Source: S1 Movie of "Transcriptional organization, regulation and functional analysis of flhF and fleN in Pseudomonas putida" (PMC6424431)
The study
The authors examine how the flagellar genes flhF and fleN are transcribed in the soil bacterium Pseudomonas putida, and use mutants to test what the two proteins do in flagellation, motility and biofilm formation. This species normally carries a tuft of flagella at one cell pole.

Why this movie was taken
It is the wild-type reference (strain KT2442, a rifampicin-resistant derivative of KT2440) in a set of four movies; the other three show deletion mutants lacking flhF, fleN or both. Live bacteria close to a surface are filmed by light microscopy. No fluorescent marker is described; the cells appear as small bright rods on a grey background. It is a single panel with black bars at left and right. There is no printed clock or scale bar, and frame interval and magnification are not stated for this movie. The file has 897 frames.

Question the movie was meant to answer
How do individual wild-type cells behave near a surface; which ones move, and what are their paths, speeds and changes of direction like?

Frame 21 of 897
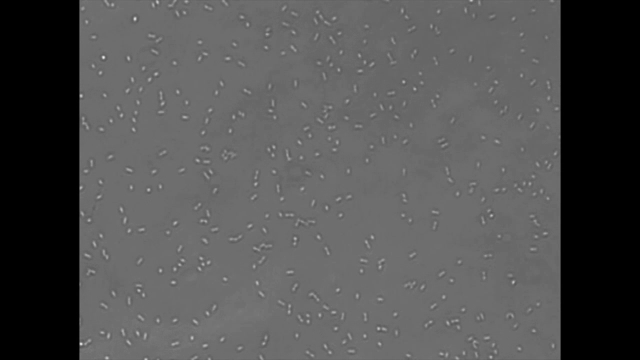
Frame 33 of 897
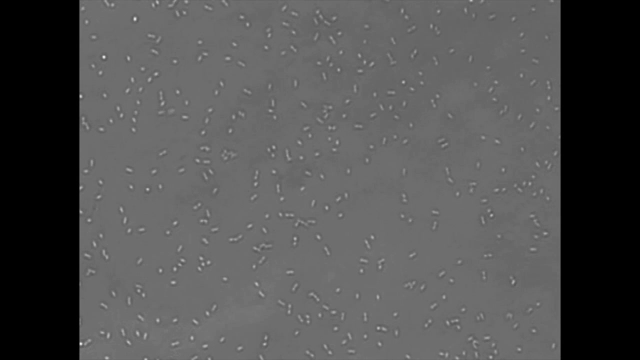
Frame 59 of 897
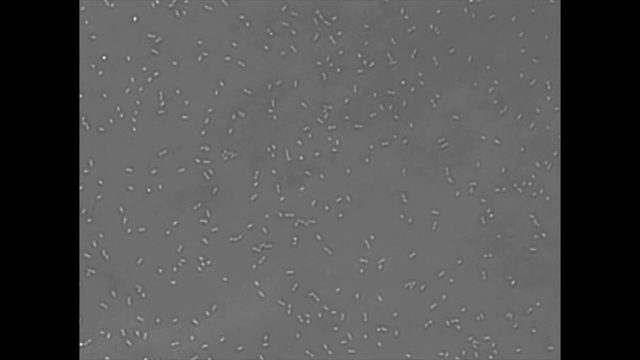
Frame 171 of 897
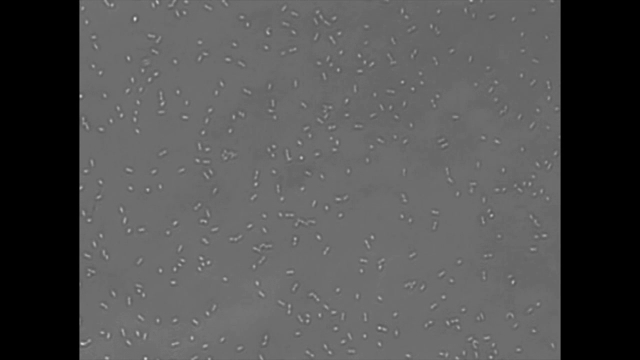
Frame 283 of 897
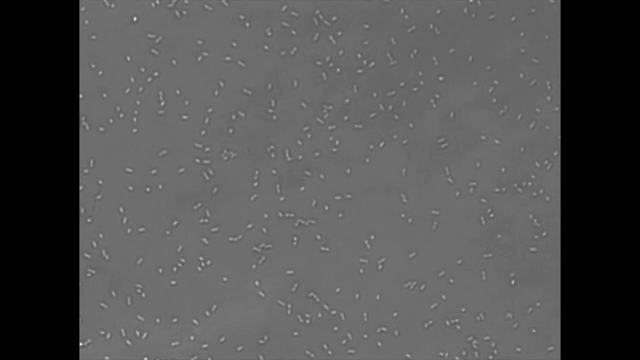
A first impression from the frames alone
One anchored cell makes long rotation runs in both senses and switches many times. The notes record clockwise and anticlockwise runs, some close to two full turns, with the cell centre circling a fixed point until the last frame. Ordered one-way steps are not expected from Brownian rocking. The background describes swimming, not body rotation at an anchor, so this cell gives an unplanned single-cell record of switching. A tuft has several motors, so long clean runs would require the motors to act nearly together or one motor to dominate; that coordination is inference. Push, pull or wrapped bundle states cannot be seen.

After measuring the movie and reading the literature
Anchored bacterium spins mostly one way, then speeds up
One bacterium fixed to the surface turns about its anchor roughly 13 times in about 30 seconds, mostly anticlockwise with only two clockwise spells of note, and speeds up sharply near the end, most likely the ordinary flagellar spinning of a stuck cell.

The tests that would settle cause cannot be run here: there is no paralysed strain, no flagellar label, no switching mutant and no stated capture rate. What follows separates what is seen in one cell from what is inferred.

Seen. The named cell, at about x=382, y=142, turns about a fixed point from the first frame to the last. It makes about 13 net anticlockwise turns as displayed. Two trackers agree on the total, 4653 and 4659 degrees. This exceeds free diffusion and sign-randomised versions of its own steps (z 9, falling to about 3 for the strictest blocks), while four immobile rods show no such trend. The reader was right that this is not random rocking.

The reader was wrong about its character. Runs of a full turn or more number three anticlockwise and none clockwise. At a 60-degree cut-off there are five runs by body angle and seven by centre position. The longest clockwise run is 199-241 degrees. A count of 21 needs a 30-degree cut-off, where slack or thermal motion is plausible. The striking feature is instead a temporary speed-up to about 2.2 turns per second in frames 790-870. Speeds depend on the S2 Fig clock, and about 44 stored images are near repeats.

Does it repeat? Five of five other wild-type candidates circle a point persistently, though their small radius makes their senses soft. Clear rotators appear in dfleN (one of three candidates) and the double mutant (one of four), and in none of three dflhF candidates. Several cells that looked like rotators in an earlier census failed this check and are withdrawn.

Inferred. Flagellar torque on an anchored cell is the simplest cause, at about 90%. A stuck filament and a stuck pole driven by a free tuft cannot be told apart. Motor coordination is untested.

The passages and figures examined in the source paper, including the stains in S1 Fig and tracks in S2 Fig, do not report anchored spinning. The nearest paper, PMC5711944, already shows stuck P. putida cells with labelled, switching bundles and motors that switch together. Tethered P. aeruginosa were measured in PMC4817248 and PMC6855561. What is left is one unlabelled P. putida cell with rotating body.

A side observation, that the rod's lean goes with turning sense while slow (16 of 18 versus 4 of 13 bouts anticlockwise), was found after the fact and fails in the fast phase. Overall: real, ordinary, and partly misdescribed.

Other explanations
(a) Brownian hinge: rejected for the net turning (z 3-9), still possible for the 30-55 deg back-swings; about 4% as main cause. (b) Aliasing of faster rotation: slow phase has small steps and ramps gradually into the fast phase, rods unsmeared; about 5%, not excludable without exposure time. (c) Flow or passing swimmers: neighbours stay still; a swimmer passes near frame 563-567, before the fast phase; flow not measured; about 2%. (d) Tracking artefact: the neighbour at (371,146) captured the first tracker and was masked; two trackers then agree on net rotation but differ on the number of runs. (e) Stuck filament versus stuck pole with free tuft: not separable here.

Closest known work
Nearest: PMC5711944 (opened, passages): P. putida with labelled flagella; cells accidentally stuck to the coverslip keep a working bundle and make several push/pull/wrap transitions; motors switch together. Same species and stuck cells; differs in that the stuck body did not rotate. PMC4817248 (opened, passages): flagellum-tethered P. aeruginosa at 45 frames/s, CCW 1.36 s and CW 1.17 s, little bias; same kind of record, one flagellum, balanced rather than one-way. PMC6855561 (opened, passages): tethered P. aeruginosa, most wild type stop within minutes, dflhF keeps spinning; reversals and speed at 100 frames/s. PMC9765564 (opened, one passage on CW/CCW bias returned). Left as new: only a body-rotation record of one unlabelled P. putida cell, one-way with a transient speed-up.

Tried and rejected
First tracker jumped to the neighbour. Axis-only census gave +3037 deg for the target because 180-degree symmetry loses fast steps, and mis-signed some cells: (430,80) was +5202 by axis and -11187 by phase, both aliased; (280,186) in dfleN fell from -2683 to +463 and (327,117) in the double mutant from +3992 to -157. Those are withdrawn as rotators, as are (194,143) and (425,250), where no cell sits for part of the time. Census crashes: checks. Wrong circle centre as cause of the two leans: rejected, both occur at the same body angle. Absolute motor sense: abandoned, image handedness is not stated. Full-turn run counts in immobile rods are noise from a near-zero radius.

